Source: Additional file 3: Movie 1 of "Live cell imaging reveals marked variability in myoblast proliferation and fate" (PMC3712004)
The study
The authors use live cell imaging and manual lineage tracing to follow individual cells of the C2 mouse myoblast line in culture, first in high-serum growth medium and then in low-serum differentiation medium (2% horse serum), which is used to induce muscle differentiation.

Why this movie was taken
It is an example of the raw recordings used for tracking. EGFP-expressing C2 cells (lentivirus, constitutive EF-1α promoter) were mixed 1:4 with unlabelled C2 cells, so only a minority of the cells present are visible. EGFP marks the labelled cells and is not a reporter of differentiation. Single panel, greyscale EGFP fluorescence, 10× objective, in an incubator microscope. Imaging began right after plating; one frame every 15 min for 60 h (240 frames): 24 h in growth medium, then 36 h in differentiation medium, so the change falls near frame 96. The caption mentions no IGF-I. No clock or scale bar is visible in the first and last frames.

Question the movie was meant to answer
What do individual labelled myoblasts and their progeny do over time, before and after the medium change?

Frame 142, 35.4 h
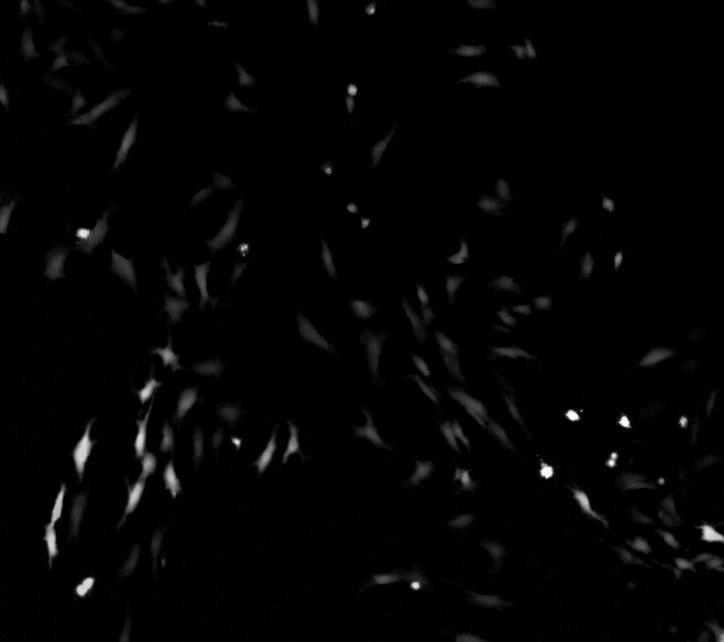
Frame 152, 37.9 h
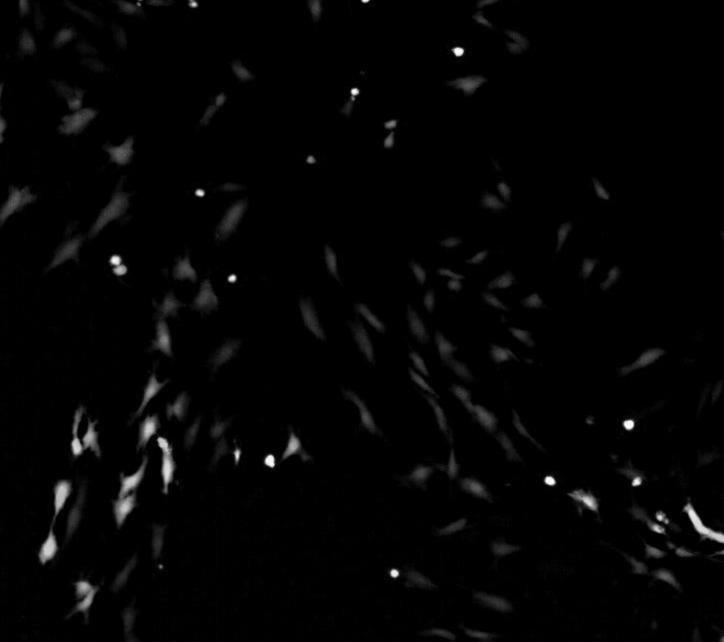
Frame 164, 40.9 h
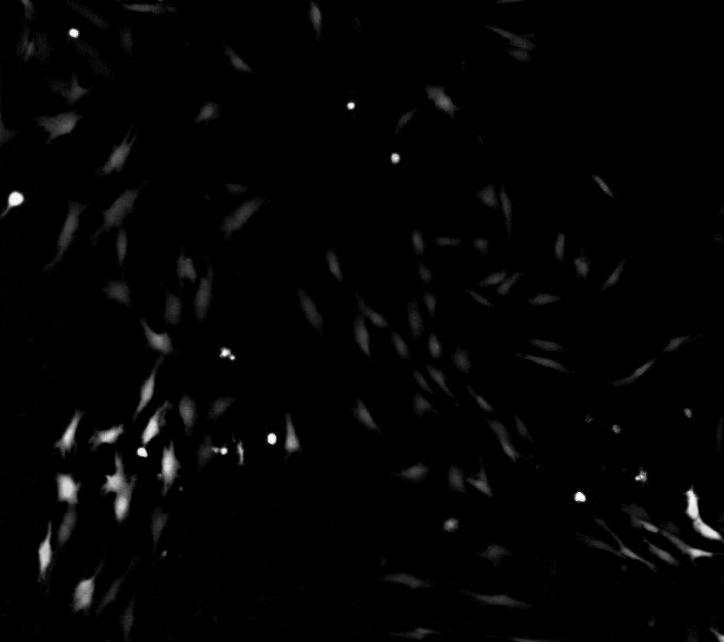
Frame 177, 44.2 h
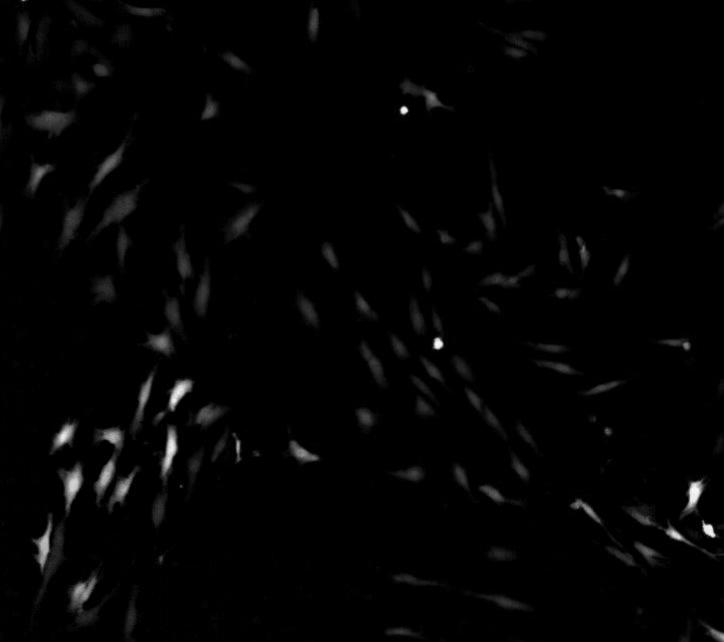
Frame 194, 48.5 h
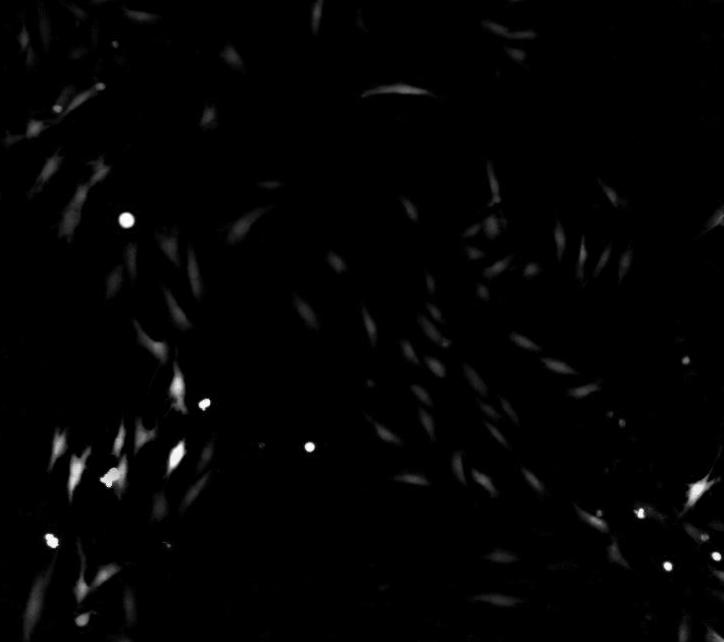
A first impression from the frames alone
Sister myoblasts die almost together within a few hours of birth. Seen: three pairs of presumed sisters collapse within about one or two frames of each other after dividing in low serum (34.6-35.1 h, about 50.7 h, about 51.5 h). The upper-central pair dies about 1.5 h apart. Some of these cells had already respread, so this is not failed cytokinesis. Established: sisters inherit similar protein levels, and correlated sister death times are known in drug-treated cancer cells. Inference: the commitment or sensitivity to die may be set in the mother cell, before or during mitosis, so that low serum reveals an inherited state.

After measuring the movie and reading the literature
Sister muscle precursor cells often die together
After serum is reduced, both daughters of a dividing mouse myoblast often die within hours of birth (6 of 27 clearly followed divisions in this movie), a shared fate that the source paper already measured.

One test came out against the strong form of the claim. When ages at death are shuffled among families that lost both daughters, 3.0 pairs fall within two frames by chance and 4 do so in the data (p=0.31). In this movie alone, sisters are therefore not shown to be closer in death time than other doomed daughters of similar age.

The events themselves are real. The bright cell at lower right divides at frame 132 and its daughters collapse at 140 and 140-141; the large left-hand sphere cleaves at 196 and both daughters bleb at 203; the bright lower-left cell divides at 197 and both daughters fragment at 206; the upper-central pair, born at 148, dies at 164 and 170. All 4 of 4 are true sisters.

Of 27 clearly followed divisions in low serum, 6 lost both daughters, 2 lost one and 19 lost neither in about 8 h. Independent fates would give 1.7 double deaths (p=0.00015). The excess survives adding two ambiguous families as one-dead (p=0.001) or keeping only four double deaths (p=0.001). Scoring was by one unblinded observer. Three of the 6 pairs are nearly simultaneous; two others, which also touched or looked tethered, died about 2.25 and 4 h apart.

The source paper measured this directly. Among 149 sibling pairs 73% shared a fate, and time from division to death correlated at 0.72 between siblings against 0.12 between random cells. Its scatter plot contains a dense cluster of pairs both dying about 2-5 h after birth. Concordance persisted with IGF-I. Its Discussion offers inherited signalling proteins and leaves shared surroundings open. The second movie is the same recording with tracks, so it adds no replication.

Cause is untested. Nothing in the film marks commitment, so the idea that death is decided in the mother before or during mitosis stays a guess. The reader also excluded incomplete division too firmly: cells that have respread may still be joined, and P2 and P3 stay in contact until death. A shared bridge is nonetheless unlikely to be general, given the tethered pairs that die hours apart. One of five mothers measured was round for about 1.25-1.5 h; the others rounded briefly. These are single cases. Clusters of unrelated deaths were not significant, in a weak test.

The observation is confirmed, the explanation partly supported, and both the result and its favoured reading are already in the source paper.

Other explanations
1. Common age of vulnerability after division. For: many deaths at 7-10 frames of age; age shuffling reproduces most tight pairs. Against: does not explain the both/neither excess nor the paper's low random-pair r. About 50% as a major contributor to the same-frame coincidences here.
2. Shared local environment. For: near P1 two other cells die at frame 140; sisters are also neighbours. Against: space-time test on 80 automatic corpse onsets not significant (lowest p=0.07, at 60 px and 2 frames), but this test is weak and unvalidated against a positive control. About 25% as main cause.
3. Unfinished abscission, one death spreading through a bridge. For: P2 and P3 sisters touch until death and P1 looks tethered to about 139; respreading does not prove abscission, so the reader excluded failed division too firmly. Against: UC1 and bright-128 sisters also touched or looked tethered and died 9 and 16 frames apart. EGFP cannot show whether bridges were open. About 10%.
4. Delayed or faulty mitosis. For: 1 of 5 mothers measured (P2) stayed round about 1.25-1.5 h. Against: the other 4 rounded about 1-2 frames. About 40% for P2, 5% in general.
5. Mistracking or artefact: below 3% for the four named pairs, higher for #4, #11, #17.

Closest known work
PMC3712004 (opened; the source and nearest paper): same experiment and claim, larger n, random-pair control and IGF-I arm. What is left as new: nothing established; only unreported details of the same-frame subset (touching sisters, one long mitosis).
PMC6139340 (opened, B cells): sibling concordance and correlated times to fate; other cell type and stimulus.
PMC6303304 and PMC6039982 (search openings only): sister or pedigree correlations in drug- or toxin-treated cells.
PMC11821534 and PMC12550545 (search openings only): mitotic duration and daughter fate, relevant only to P2.
The source cites refs 7 and 8 for sibling concordance under apoptosis-inducing agents; I recall Spencer et al. 2009 as one, but PMC2858974 could not be opened, so this is memory only.

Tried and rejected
Spliced or duplicate frames: none. Movie S4 as replicate: same recording. #22: corpse at 140 is not its daughter; it probably belongs to #15. UC2 first read as one-dead, corrected to both-dead. First fate table (9/3/22) counted one one-dead family too many and rounded the survivors; redone with listed families and sensitivity cases. Tighter-than-age-matched timing: not significant. Local death bursts: not significant, weak test. Bridge or long mitosis as general rule: contradicted by loose touching pairs and by 4 of 5 mothers. Limits: one unblinded scorer, about 8 h follow-up, crowded and dim families left out or marked uncertain.

